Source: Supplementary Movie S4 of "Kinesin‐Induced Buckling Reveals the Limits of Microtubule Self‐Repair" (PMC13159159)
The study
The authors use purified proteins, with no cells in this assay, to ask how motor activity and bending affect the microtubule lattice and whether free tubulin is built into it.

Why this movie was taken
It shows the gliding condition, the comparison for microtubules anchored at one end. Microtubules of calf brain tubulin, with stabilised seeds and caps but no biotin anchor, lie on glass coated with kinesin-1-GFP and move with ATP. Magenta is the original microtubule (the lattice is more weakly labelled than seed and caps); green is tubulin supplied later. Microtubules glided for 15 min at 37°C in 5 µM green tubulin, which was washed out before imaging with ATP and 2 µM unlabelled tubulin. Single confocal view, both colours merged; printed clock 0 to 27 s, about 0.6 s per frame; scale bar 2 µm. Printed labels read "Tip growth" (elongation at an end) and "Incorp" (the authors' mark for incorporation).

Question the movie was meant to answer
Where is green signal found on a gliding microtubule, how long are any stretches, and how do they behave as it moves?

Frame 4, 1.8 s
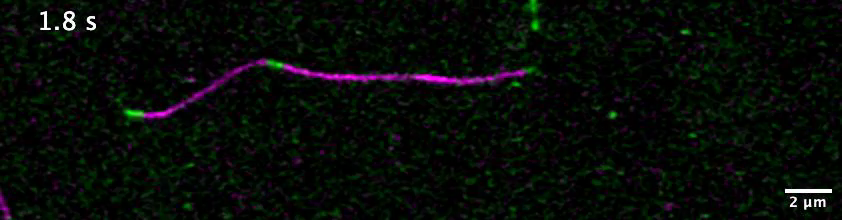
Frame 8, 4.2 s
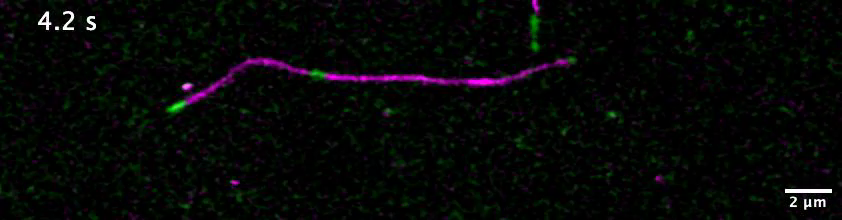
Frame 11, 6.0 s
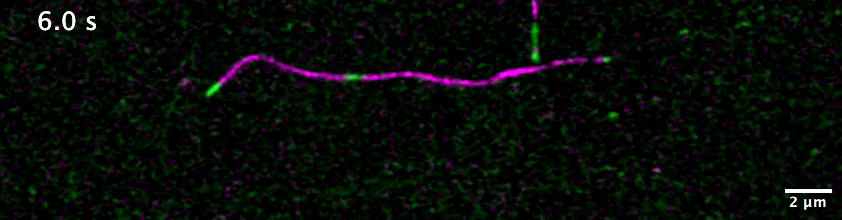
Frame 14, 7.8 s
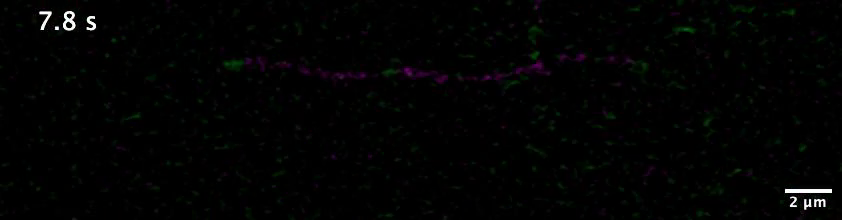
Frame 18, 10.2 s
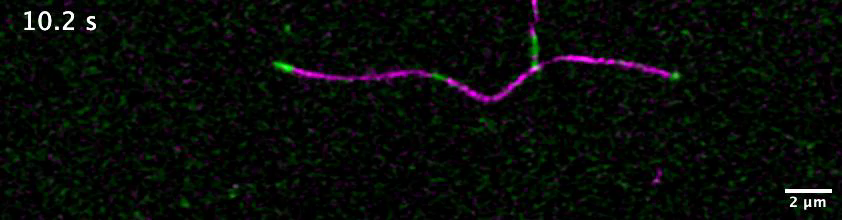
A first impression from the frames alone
The second microtubule's long late-tubulin end may be two pieces: a short tip extension and a separate ~0.9 µm shaft stretch. Seen in frames: the second microtubule's ~1.5 µm late-tubulin end is not uniform. A terminal spot about 0.3–0.5 µm long is set apart from a stretch of about 0.9 µm by a narrow zone where late tubulin drops. In some frames original-lattice signal shows there (frames 10–12, 18), and a paler band recurs at frames 27, 33 and 46. Inference: this filament may also carry a shaft stretch between original lattice and a tiny original remnant at the tip. Its leading extension would then be short, like the front end of the main microtubule. That would remove the oddity in Note 3, where a presumed minus end seemed to have grown most. It would also make a second incorporation or joining event in one field. Alternatives are uneven labelling, overlapping noise, or, after contact, signal from the gliding shaft.

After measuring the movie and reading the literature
A microtubule's green end is two pieces
The long green end of one gliding microtubule is split, at a fixed place, into a short bright tip and a separate stretch of about one micrometre; whether old microtubule survives in the narrow gap between them is not settled.

In this assay green marks tubulin that joined a microtubule during 15 minutes of gliding: growth at an end, incorporation within the shaft. A second, unlabelled microtubule enters from above with a green leading end about 1.5 µm long. The first reader suggested that this end is two pieces with old lattice between them.

First, what went against it. Magenta in the gap exceeds twice its surroundings in only 7 of 17 frames free of the other filament, and in none of frames 3-8. Plain green tips carry comparable magenta: the main filament's trailing tip averages about 32, and in Movie S6 30% of windows exceed 18. The level therefore proves nothing. Its position does favour old lattice, since in frames 9-13 and 41-46 magenta peaks at the dip (p=0.003 and 0.004, optimistic because frames are correlated). I put old lattice at even odds.

The split in the green itself is firm, for this one filament. In 11 of 11 frames before contact, green falls below half of the weaker neighbouring peak about 0.5 µm behind the tip. The dip keeps its distance of about 1.0 µm from the rear edge through all four periods of the movie, including after the filament pivots, though it is shallower after release (below half in 2 of 6 frames). Two of two comparison tips have no such dip: median ratios 1.00 and 0.92, against 0.40 here. So a spot of about 0.4 µm and a stretch of about 0.95 µm are seen.

What made them is untested. A short end extension plus a shaft stretch fits best, and would mean that the presumed minus end grew only about 0.4 µm. Polarity is not marked, and no bright seed is visible. An uneven single growth, a regrown break or a joined fragment would look much the same.

The kind of event is known. PMC7611741 describes micrometre-long shaft stretches in kinesin-1 gliding. The source paper plots gliding stretches of this length and shows neighbouring stretches, and one almost at an end, in buckling microtubules. Movie S5 has one pair split by a short magenta gap; neither S5 nor S6 was seen to show an end like this one. The gliding figures and the supplements opened do not describe this filament.

What remains is one example of a stretch lying so close to an end extension that the two look like one, which could matter when ends are counted. Raw separate channels and more gliding fields would settle the gap.

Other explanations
1. One end growth with an uneven or partly filled zone (about 0.3). For: green never reaches background in the bright frames, the dip is shallower in 41-46, and magenta is absent in 3-8. Against: two of two comparison tips are uniform, and magenta, when present, peaks at the dip.

2. A broken end that regrew, or a short piece joined on (about 0.18). For: no bright seed or cap at this end. Against: no such event was seen. It gives the same picture and cannot be separated here.

3. A green aggregate or clustered kinesin-GFP (same 488 channel) on the tip (about 0.07). For: the spot is nearly diffraction-limited. Against: brightness like the stretch, fixed place at the tip throughout.

4. Noise, smoothing or compression. Below 0.03 for the green dip (fixed place in 40 aligned frames). About 0.45 for the magenta: the authors subtracted background and smoothed, and plain green tips carry similar magenta.

5. Light from the crossing shaft. Excluded for the green dip (seen before contact and after release), but it dominates the magenta in frames 18-40. Frames 18, 27 and 33 named by the first reader are not independent evidence of old lattice.

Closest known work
- PMC7611741, opened (passages): nearest known. Same: kinesin-1 gliding of capped GDP microtubules in green tubulin gives micrometre-long shaft stretches of constant length, whose number rises with time. Differs: the passages read describe no stretch beside an end extension and no two-piece end.
- PMC13159159, opened (source): neighbouring stretches, and one almost at an end, in buckling microtubules.
- PMC7280784 and PMC13345139, search abstracts only: repair at defects and of kinesin damage; ends of gliding microtubules are not mentioned in the abstracts.
What is left as new: one example of a stretch lying so close to an end extension that the two look like one.

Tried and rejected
- Magenta in the gap in frames 3-8: looked for twice, not found.
- Magenta level as proof of old lattice: rejected after controls showed similar levels in plain green tips.
- Static magenta speck under the filament: disfavoured, since signal at that fixed position falls when the filament moves on.
- Frames 18-40 for magenta: rejected, the crossing shaft dominates.
- A dip as a general property of green segments: rejected by two comparison tips.
- A weak green rise about 1.0 µm behind the rear edge, where magenta falls: noticed, not pursued.

